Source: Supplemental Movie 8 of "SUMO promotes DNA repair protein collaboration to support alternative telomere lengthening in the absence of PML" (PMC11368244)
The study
The authors work with U2OS human osteosarcoma cells, which maintain telomeres by the alternative lengthening (ALT) pathway, and with PML knockout U2OS cells, which lack PML bodies. They use a chemical dimerizer to bring chosen proteins to telomeres in living cells and ask how SUMO and DNA repair proteins act there.

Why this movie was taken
It tests one repair protein, Rad51AP1, in a PML knockout cell. Rad51AP1 is fused to mCherry and eDHFR; the telomere protein TRF1 is fused to 3xHalo and GFP and marks telomeres. The dimerizer (TFH), which links eDHFR to Halo, was added after the first time point. Left panel: composite, Rad51AP1 magenta and TRF1 green; middle: Rad51AP1 alone, in grey; right: TRF1 alone, in grey. Images are about 5 min apart, and the printed clock runs from 0 to about 180 min. Any box drawn marks a region chosen by the authors. Scale bars 5 µm.

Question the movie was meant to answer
After the dimerizer is added, do the distribution of Rad51AP1 and the number, brightness, shape and position of the TRF1 foci change, and if so how and when?

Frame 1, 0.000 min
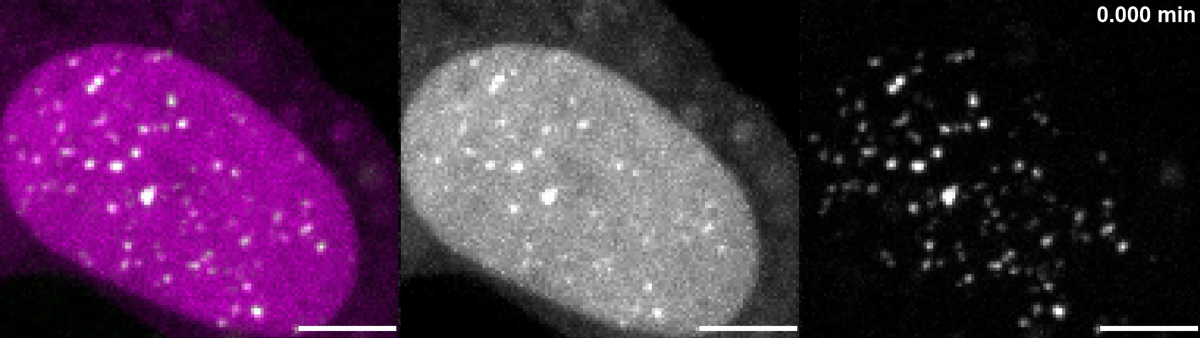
This U2OS cell keeps its chromosome ends long without telomerase. In ALT, a broken or stressed telomere copies telomeric DNA from another by homology-directed repair, and in most ALT cells PML bodies gather telomeres and repair factors into clusters. This cell has no PML, so that scaffold is missing. Rad51AP1 binds DNA and helps strands invade a homologous template, forming D-loops; other work ties it to ALT telomere synthesis [PMC12704761] and to SUMO. TRF1 coats the double-stranded TTAGGG repeats, so each TRF1 focus is a telomere or an unresolved group of them. The dimerizer will tether Rad51AP1 to TRF1, testing whether concentrating this one repair protein can draw telomeres together without PML.

Before dimerizer, the telomeres are mostly dispersed: roughly 80 to 90 resolvable TRF1 foci of very unequal brightness fill the nucleus, as expected from the uneven telomere lengths of ALT cells, though the brightest may already be small clusters. Most Rad51AP1 is a soluble nucleoplasmic pool, with a little in the cytoplasm. It is already enriched at about half of the telomeres: it stands roughly 40% above the nucleoplasm at the quarter brightest for TRF1, while the dimmest show little. That probably reflects its own affinity for ALT telomeres. In a companion cell of this study whose GFP is not on TRF1, the same Rad51AP1 fusion also forms a few foci at the first time point, so GFP bleed-through is unlikely to explain the enrichment, although it was not excluded in this cell.

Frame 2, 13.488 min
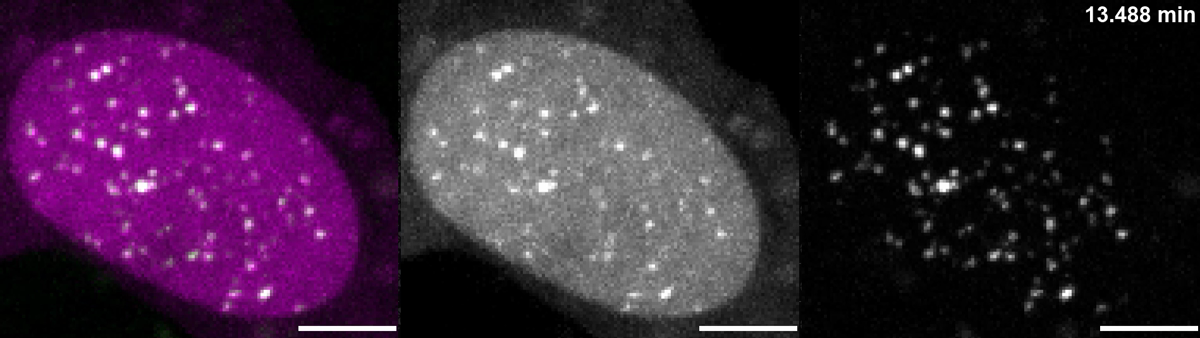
The dimerizer has probably begun to load Rad51AP1 onto telomeres, but the telomeres have not yet gathered. Rad51AP1 now stands out at about four fifths of the TRF1 foci rather than half, including some near the nuclear edge, while its nucleoplasmic pool is about a fifth dimmer. Soluble Rad51AP1 captured by TRF1 would give this pattern, because each TRF1 molecule carries three Halo tags and even a short telomere offers many docking sites. The cytoplasm, however, dims by about a quarter, at least as much as the nucleoplasm, so bleaching could account for much of the loss; it is the gain at the telomeres, still modest, that points to recruitment.

TRF1 foci remain numerous and dispersed. The brightest telomere focus now has a smaller one pressed against its side, yet the elongated doublet near the nuclear edge has resolved into two spots. Contacts forming and separating like this fit ordinary chromatin motion, along with a slight shift of the whole nucleus. Recruitment therefore appears to precede any lasting telomere fusion.

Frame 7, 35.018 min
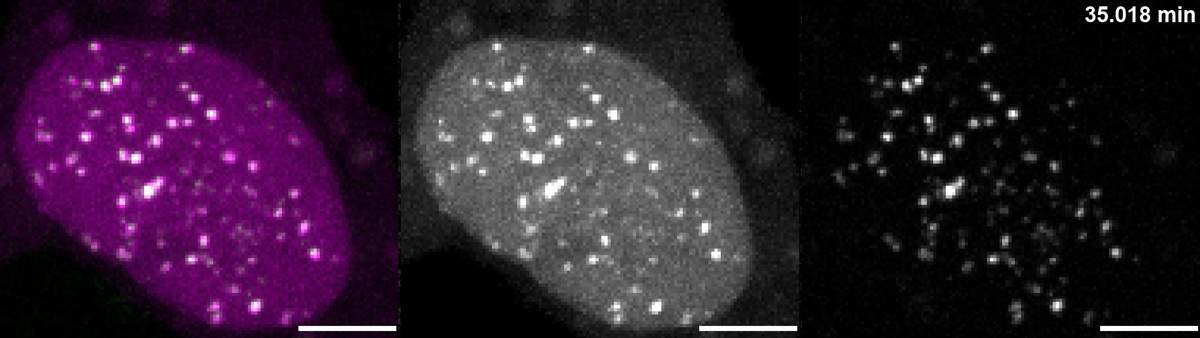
Rad51AP1 is now clearly accumulating on telomeres. Over this interval its foci become brighter and more numerous, including at many dim TRF1 sites, while the nucleoplasmic pool keeps falling. Bleaching or defocus alone would not brighten the foci as the background fades, so this strengthens the case for capture of soluble Rad51AP1 by the dimerizer, although bleaching may still add to the loss.

Clustering remains limited and local. The brightest telomere focus and its small neighbour have stayed joined as an elongated body for most of the interval, with Rad51AP1 along its length and TRF1 strongest at one end. The contact is thus more lasting than ordinary collisions, but the partners have not rounded up into one focus. Probably Rad51AP1 or DNA bridges hold them while the tethered chromatin resists full merging. Elsewhere, a short string of telomeres near the nuclear edge formed and then separated into spots, and TRF1 foci remain numerous and dispersed.

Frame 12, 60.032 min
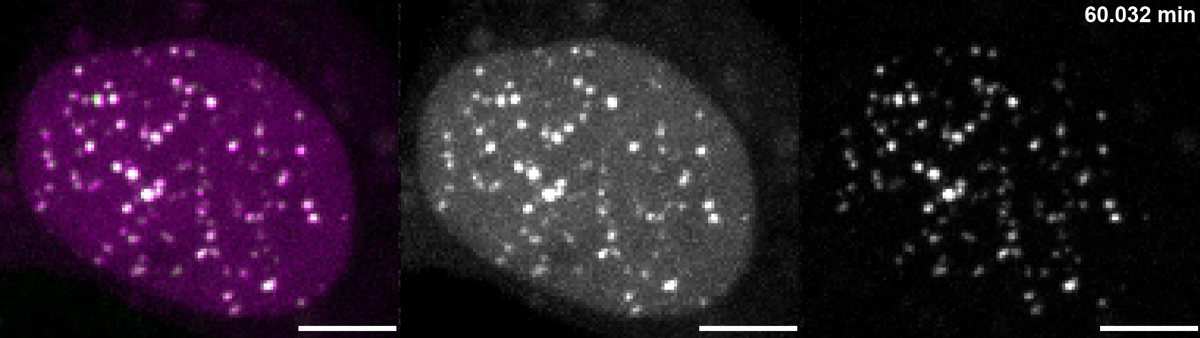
Rad51AP1 keeps its hold on the telomeres, but an hour after the start that enrichment has not gathered them into a few large clusters. Its foci, including many dim ones, still coincide with TRF1. The nucleoplasmic pool fades a little more without an equally clear gain at the foci, so capture may be slowing and bleaching may account for part of the loss.

Telomere contacts are mostly reversible. A bright pair near the nuclear edge presses together almost into one body by about 47 min, then separates with a clear gap. Deeper inside, a weak telomere drifts away from one bright partner and comes to lie against another. The largest cluster is the exception: it shifts between compact and lobed shapes but keeps a smaller focus at its side, and a neighbouring pair has moved nearer without joining.

Rad51AP1 therefore probably provides weak, exchangeable bridges rather than a cohesive condensate that fuses on contact, although some contacts may only be overlaps in depth.

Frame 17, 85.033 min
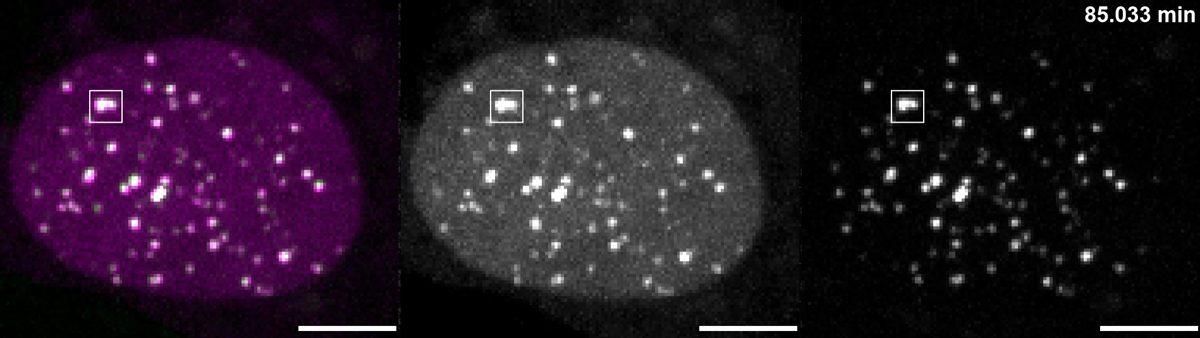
Rad51AP1-loaded telomeres are now starting to join, slowly and in isolated pairs. The boxed pair is probably the one near the nuclear edge that has made and broken contact since the start. Its gap is widest, about 1.2 µm, at 65 min, then closes stepwise to about 0.7 µm at 80 min and 0.5 µm at 85 min, when the two form one elongated body with Rad51AP1 and TRF1 along its length. Random chromatin motion probably brought them together, and Rad51AP1 bridges may now hold them. The shape still shows two ends, so this is attachment rather than full coalescence, and its permanence is untested.

Other close neighbours do not advance. The bright telomere beside the largest cluster and its dimmer partner swing round each other but keep a spacing of about 0.7 to 0.9 µm throughout, so their apparent touch at 85 min is no closer than before. The largest cluster switches between compact and lobed shapes, and by 85 min its small partner is again a distinct focus about 0.7 µm from its centre, so that long-lasting contact has loosened rather than fused.

The number of TRF1 foci stays at roughly 80 to 90. Most telomeres remain dispersed, and Rad51AP1's clustering effect still looks weak.

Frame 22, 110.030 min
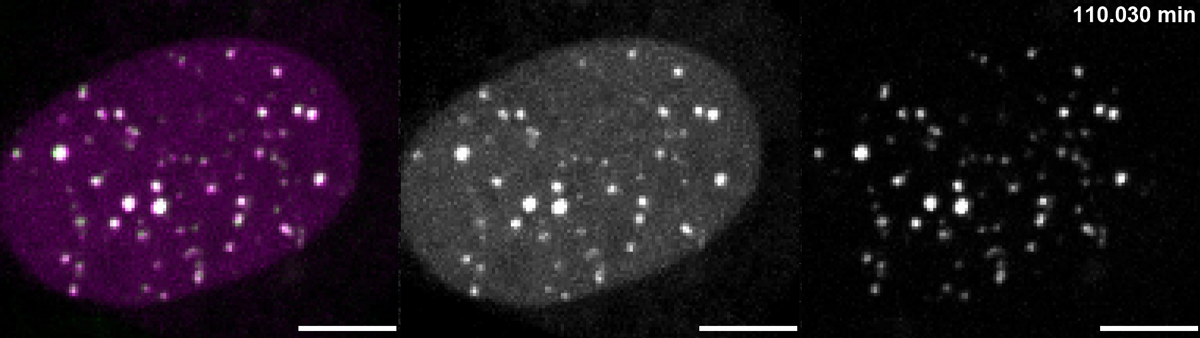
The two boxed telomeres have now gone from attachment to full merging. The elongated body rounds into one compact, bright focus by 90 min, and Rad51AP1 and TRF1 stay together in it through 110 min. Its total TRF1 signal is close to that of the two telomeres before they met, so one has joined the other rather than drifted out of focus. Rounding within one interval suggests that Rad51AP1-rich telomere coats can coalesce like soft droplets, although compaction of bridged chromatin could look the same. The brief stretching of many foci at 105 min is probably nuclear movement during the exposure.

Other contacts come apart over the same interval. The small telomere that had leaned on the largest cluster for more than an hour moves away, from about 0.7 to 1.1 µm by 100 min, and stays there; the cluster looks rounder because it has lost this partner. The dimmer partner of the bright neighbour keeps within about 0.9 µm until 100 min, then drifts off to about 1.3 µm. A close pair at the opposite nuclear edge narrows and widens its gap without joining. Even Rad51AP1-loaded telomeres can therefore lie close for an hour without fusing, and pulling by their own chromosomes may part them.

The nucleus turns by almost 30° over this interval. The TRF1 focus count holds near 80 until 105 min and drops to about 60 only at 110 min, when total TRF1 signal also falls, so this is probably defocus rather than fusion.

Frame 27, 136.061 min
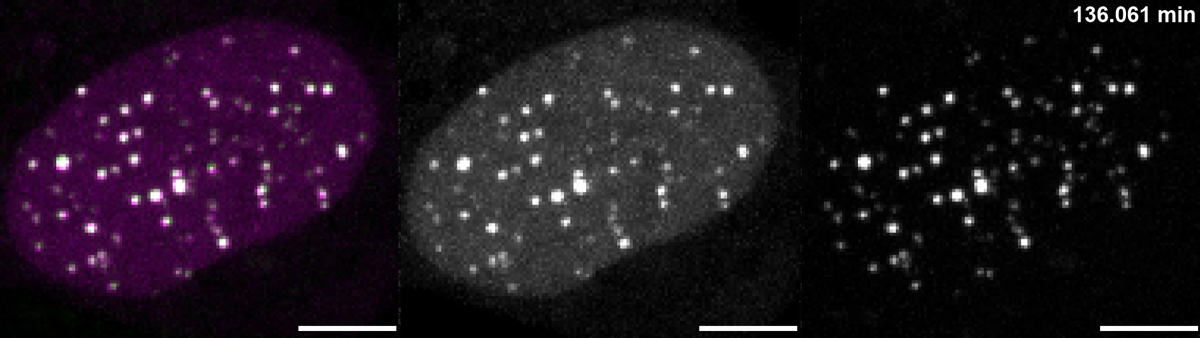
Rad51AP1-loaded telomeres are still being drawn into contact one pair at a time, while the network as a whole stays dispersed. The small telomere that had left the largest cluster holds its distance of about 1.1 µm until 121 min, then returns in steps to about 0.7 µm at 136 min, giving the cluster a lobed outline again. Two foci on the far side of the nucleus approach from roughly 1.4 to 0.7 µm by 126 min and stay that close over the last few frames. Such approach probably reflects constrained chromatin diffusion, perhaps with capture by Rad51AP1, although nuclear rotation could shorten the apparent gaps. Neither pair has rounded up, and the first shows that a lost contact can be regained, as expected if both telomeres are confined to the same small region.

The bright neighbour of the largest cluster looks two-lobed at 126 min only. Several nearby foci double in the same frame, so nuclear movement during the exposure probably explains it. The neighbour is round again by 131 min and stays separate, as does the close pair at the opposite edge, which keeps a gap of about 0.9 to 1.0 µm.

Many dim TRF1 foci reappear at 116 min, taking the count from about 60 back to nearly 90, which confirms that their loss at 110 min was largely defocus rather than fusion.

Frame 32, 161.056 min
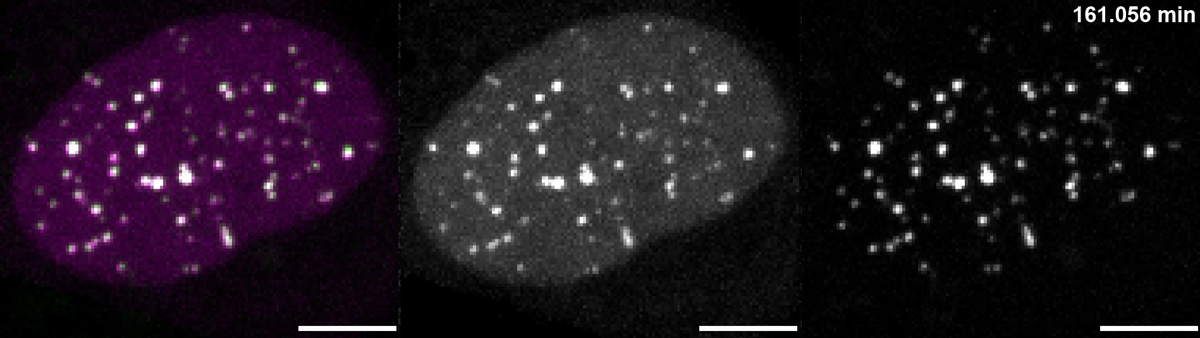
Rad51AP1-loaded telomeres complete another fusion. The close pair at the nuclear edge, the one that earlier hovered without joining, stays about 0.8 µm apart through 146 min, forms a single elongated body by 151 min, and is one compact, bright focus by 161 min, with Rad51AP1 and TRF1 together and about the same total TRF1 signal. Its earlier failure to merge was therefore delay rather than incompatibility. The slow step is probably bringing tethered chromatin close enough for Rad51AP1 bridges to hold; rounding follows within about 10 min.

The bright neighbour of the largest cluster also captures a telomere, probably the dimmer partner that drifted away from it after 100 min: their spacing narrows steadily from about 1.6 µm at 141 min to contact at 161 min. The small telomere on the largest cluster remains attached, sometimes blended with it and sometimes distinct.

A bright focus at the concave stretch of the nuclear edge draws out into a streak from 151 min and keeps that shape while most other foci stay round, so general nuclear motion is unlikely. Dim telomeres nearby may be joining it, or chromatin may be pulling it. Most telomeres still remain dispersed.

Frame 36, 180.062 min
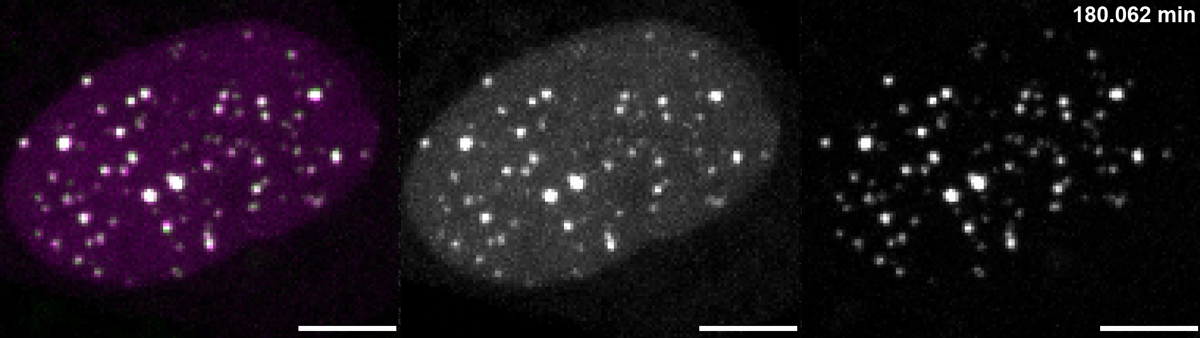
Rad51AP1-loaded telomeres finish another merger. The bright neighbour of the largest cluster and the telomere it captured form one elongated body by 166 min, round up by 171 to 176 min and stay compact through 180 min, with Rad51AP1 and TRF1 together. Slow encounter followed by quick rounding again fits liquid-like coalescence, though bridged chromatin compacting remains possible.

Other contacts are still reversible. A dim doublet at the nuclear edge closes into one focus by 171 min and stays closed, but this telomere was already a single focus until 151 min and had only briefly opened into two, so it is a re-closure rather than a new fusion; the halves could be replicated sister telomeres or two telomeres overlapping in depth. Another doublet nearly unites at 171 min, then parts clearly by 180 min. The largest cluster's small partner protrudes at 171 min, then draws back in without clearly fusing. The earlier streak resolves into two adjacent foci before partly closing again, so it was probably neighbouring telomeres rather than one stretched telomere.

After three hours, tethered Rad51AP1 appears able to support telomere clustering without PML, but roughly 80 foci remain, close to the starting number, and many telomeres are still dispersed. This cell alone cannot exclude spontaneous fusion.

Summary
This ALT cell lacks PML bodies, the usual scaffold for gathering telomeres, so dimerizer-tethered Rad51AP1 must act at TRF1-coated telomeres without them. At 0 min, Rad51AP1 is mostly nucleoplasmic, with enrichment at about half of the telomeres, chiefly the bright ones. By 13 min it stands out at about four fifths, and by 35 min at over nine tenths, including dim ones, while the soluble pool falls. This fits capture on TRF1's Halo tags. The pool keeps falling after 35 min although the foci gain little more, so bleaching probably adds to the loss.

Clustering lags behind recruitment. During the first hour most contacts form and separate. The boxed pair, whose partners had probably already touched at 0 and 47 min, joins by 85 min and is round by 90 min. Another pair at the nuclear edge, about 1 µm apart for most of the movie, joins by 151 min and is compact by 161 min. The largest cluster's bright neighbour captures a telomere at 161 min and rounds by 171 to 176 min. Meanwhile the largest cluster loses its small partner (85–100 min) and regains it (by 136 min). Slow encounter of chromatin-tethered telomeres probably limits the rate, with Rad51AP1 bridges holding some of those that meet. At 180 min a few foci are larger and brighter, but many telomeres remain dispersed.

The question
Yes, both change, and the movie answers partly. Rad51AP1 shifts from a diffuse pool to telomere foci, clearly between 0 and 35 min. TRF1 foci then merge locally from about 85 min: joined pairs pass from elongated to round and leave fewer, brighter foci where they meet (85–90, 151–161 and 161–176 min). Merging is sparse: the number of resolvable TRF1 foci falls by at most about a tenth (from 80–95 to about 80, depending on the threshold), with a brief defocus dip at 110 min. The three brightest foci go from about 11% to 14% of the focal TRF1 signal. Positions change through pairwise approach, superimposed on whole-nucleus rotation. Recruitment is well supported. That Rad51AP1 causes the clustering is suggested but not proven. In the companion movie of a SUMO3 mutant that cannot bind SIMs, the mutant is also recruited to telomeres, yet the share held by the three brightest foci does not rise over about 145 min (about 7.5%) and the foci stay dispersed; but that is one cell, with a different protein, and there is no dimerizer-free Rad51AP1 cell.

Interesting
1. Rad51AP1 marks many bright telomeres before dimerizer (0 min). Long or damaged ALT telomeres may recruit it without PML. The companion movie with Rad51AP1 and HOtag3, which has no GFP on TRF1, also shows a few Rad51AP1 foci at its first time point, which argues against GFP bleed-through as the whole cause. Confidence is moderate to high. Mark telomeres in that setting, and test Rad51AP1 mutants defective in DNA or SUMO binding.

2. Merged pairs round within about 5–15 min, yet other close telomeres part, such as the largest cluster's small partner (85–100 min) and the doublet at 171–180 min. The coats may coalesce like liquid only once enough Rad51AP1 accumulates or chromatin slackens; compaction of bridged chromatin could look similar. In the HOtag3 companion movie, two Rad51AP1 foci that appear as one at 65 min are two again by 95 min and stay so to 150 min, so contact does not guarantee fusion there either. Confidence is moderate for fast rounding, low for liquidity. Use FRAP, faster three-dimensional tracking and a dimerizer-release experiment.

3. The nucleus turns substantially: after a slight turn the other way in the first half hour, the telomere pattern rotates by almost 60° between about 30 and 121 min, fastest from 80 to 121 min, then nearly stops. Cytoskeletal forces acting through the LINC complex could drive this and perhaps alter telomere encounters. Two of the three fusions occur after the turning has stopped, so rotation is not required for them. Confidence is high for rotation, low for any effect on clustering. Disrupt LINC or microtubules and compare fusion rates after rotation correction.

